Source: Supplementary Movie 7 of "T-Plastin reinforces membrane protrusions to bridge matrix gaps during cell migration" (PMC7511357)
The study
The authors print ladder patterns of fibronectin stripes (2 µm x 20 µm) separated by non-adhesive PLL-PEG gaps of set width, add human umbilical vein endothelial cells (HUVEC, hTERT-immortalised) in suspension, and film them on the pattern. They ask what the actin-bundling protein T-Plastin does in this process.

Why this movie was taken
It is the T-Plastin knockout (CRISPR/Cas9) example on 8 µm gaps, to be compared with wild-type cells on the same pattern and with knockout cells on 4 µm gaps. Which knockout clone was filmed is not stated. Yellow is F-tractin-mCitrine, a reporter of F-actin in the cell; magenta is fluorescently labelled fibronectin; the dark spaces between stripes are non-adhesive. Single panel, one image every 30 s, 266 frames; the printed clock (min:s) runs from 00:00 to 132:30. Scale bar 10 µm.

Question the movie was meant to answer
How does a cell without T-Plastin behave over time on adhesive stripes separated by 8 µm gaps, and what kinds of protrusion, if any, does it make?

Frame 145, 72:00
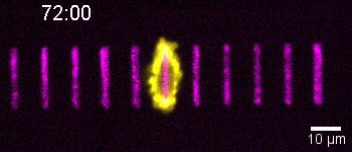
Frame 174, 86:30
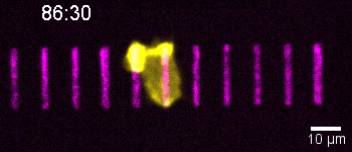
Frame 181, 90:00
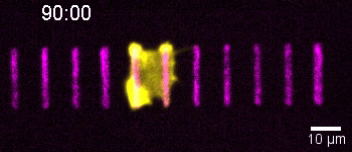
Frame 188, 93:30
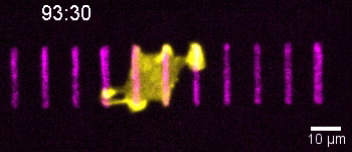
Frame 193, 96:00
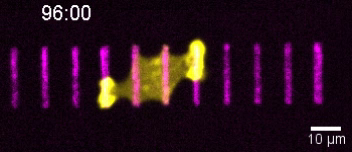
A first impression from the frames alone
Cortical F-actin ring is lost cell-wide around the first crossing and does not return. Seen: for over 70 min the cell has a bright, knobbly F-actin rim. At 83:00 much of both flanks is already dim, with dense F-actin confined to the two stripe ends. At 86:30 the flanks are smooth and evenly dim and dense F-actin sits only at the new foothold and launching tip. The knobbly rim never re-forms in later frames, although local dense fronts do. The notes put the end of blebbing at 84:30, before contact. Inference: this resembles a switch between two self-sustaining states, a rounded contractile cortex and a flat sheet with local fronts, with contact locking in the second. Loss of height on flattening could also remove a cortical rim from the optical section.

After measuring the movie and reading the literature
Blebbing actin rim disperses as cell starts spreading
One cell stuck on an adhesive stripe for over an hour kept a thick, bubbling actin rim; the rim smoothed about a minute before the cell reached the next stripe, and its actin signal then shifted to the new foothold as the cell spread.

A T-Plastin knockout endothelial cell sat on one fibronectin stripe for over an hour, edged by a thick, blebbing F-actin rim, then spread over six stripes. The first reader proposed that the rim was lost cell-wide around the first crossing and that contact locked a switch between two self-sustaining states. This is one event in one cell; cell height, myosin II and reversibility, which a mechanism would need, cannot be tested here.

The change is real but differs from the description. At frame 167, the proposed start, rim brightness is normal, and single flanks had dimmed and recovered before. The lasting change begins at frames 169-170, when both flanks smooth together; none of 143 earlier frames has both flanks as even, clearly so only at 170. A protrusion first reaches the left stripe at frame 171. Strong dimming follows as signal builds at the foothold: mid-body 181 to 90, foothold 3 to 191, whole cell up. "Lost" should read "smoothed, then moved and thinned". The bright all-round rim does not return: none of the 95 frames from 172 reaches the earlier median, though three reach its low tail, and small knobs appear locally. Two edge-roughness measures fail to show smoothing. Drift, bleaching and refocusing do not explain the event.

Contact is neither the trigger nor sufficient. Smoothing came 30-60 s before it, and an earlier bleb touching the same stripe's edge at frame 33 was withdrawn with the rim unchanged: one of two touches led to spreading.

The full pattern repeats in none of four other movies, two untestable. On 10 um gaps, where no crossing was seen, blebbing continues, though that movie also dims. On 4 um gaps a knockout cell stops blebbing as it spreads but keeps a broad bright rim, so rim loss at first crossing is not general. The wild-type 8 um movie is saturated, so nothing follows about T-Plastin.

The likeliest account is ordinary onset of spreading: a rounded cell gains a foothold, builds local fronts and flattens. Flattening probably adds to the dimming but not to smoothing at nearly unchanged area. Bistability is untested and disfavoured.

The paper describes blebbing on wide gaps, filopodia-led crossing on 8 um and more stripes occupied after myosin inhibition. Its figure for this cell starts after spreading. The nearest paper opened describes adhesion-linked switching between blebs and lamellipodia on micropatterns. What remains new is a timing detail in one cell.

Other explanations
1. Flattening/optical section alone: about 50% that it is a substantial part of the dimming. For: confocal imaging; in-plane signal and area rise after contact. Against as sole cause: smoothing occurs at nearly unchanged area (2,196-2,231 px at 169-170) with steady stripe focus. Height was not measured. 
2. True bistable switch locked by contact: about 10%. For: 69 min in one state, 47 min in the other, no return in 95 frames. Against: touch at frame 33 did not switch the cell; smoothing precedes contact; persistence with more adhesion needs no memory; no return test. 
3. A chance rim lull coinciding with a protrusion that adhesion then stabilised: about 30%, overlaps the best explanation. For: earlier one-sided dips. Against: the two-sided lull at frame 170 is unmatched in 143 earlier frames. 
4. Bleaching, drift, refocus or display scaling as cause of the 169-175 change: under 5%. 
5. T-Plastin-specific effect: cannot tell; wild-type 8 um movie is saturated.

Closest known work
Nearest opened: PMC3989058 (review): Walker carcinosarcoma cells switch instantly between blebs on low-adhesion and lamellipodia on highly adhesive micropatterned substrates. Same: adhesion-linked change from blebs to actin fronts. Differs, and left as new: one endothelial cell on a fixed pattern, two-sided rim smoothing 30-60 s before contact, then signal shift to the foothold. PMC7511357 (opened, source): the two states by gap width, not the switch in one cell. PMC4773234 (opened): newly seeded rounded cells bleb, later blebs are confined to leading edges; cites Norman 2011 on endothelial blebbing during spreading, which I could not find or open. PMC4328143 (opened): reversible contractility switch kept by positive feedback, opposite direction, zebrafish cells. PMC2581916 (abstract only): fibroblast spreading phases.

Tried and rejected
Edge roughness by smoothed mask and by cubic residual: neither shows smoothing; both respond to overall shape, so smoothness rests on rim unevenness and inspection. Fixed-column flank profile unreliable after about frame 175 as the cell shifts left; box sums and direct views used instead. Rim/core ratio across movies: uninformative because of saturation and elongated shape; Movie 1 output was cut off. Bright-contour share is confounded by dimming in Movie 3. Drift, bleaching, refocus and repeated frames rejected as causes.

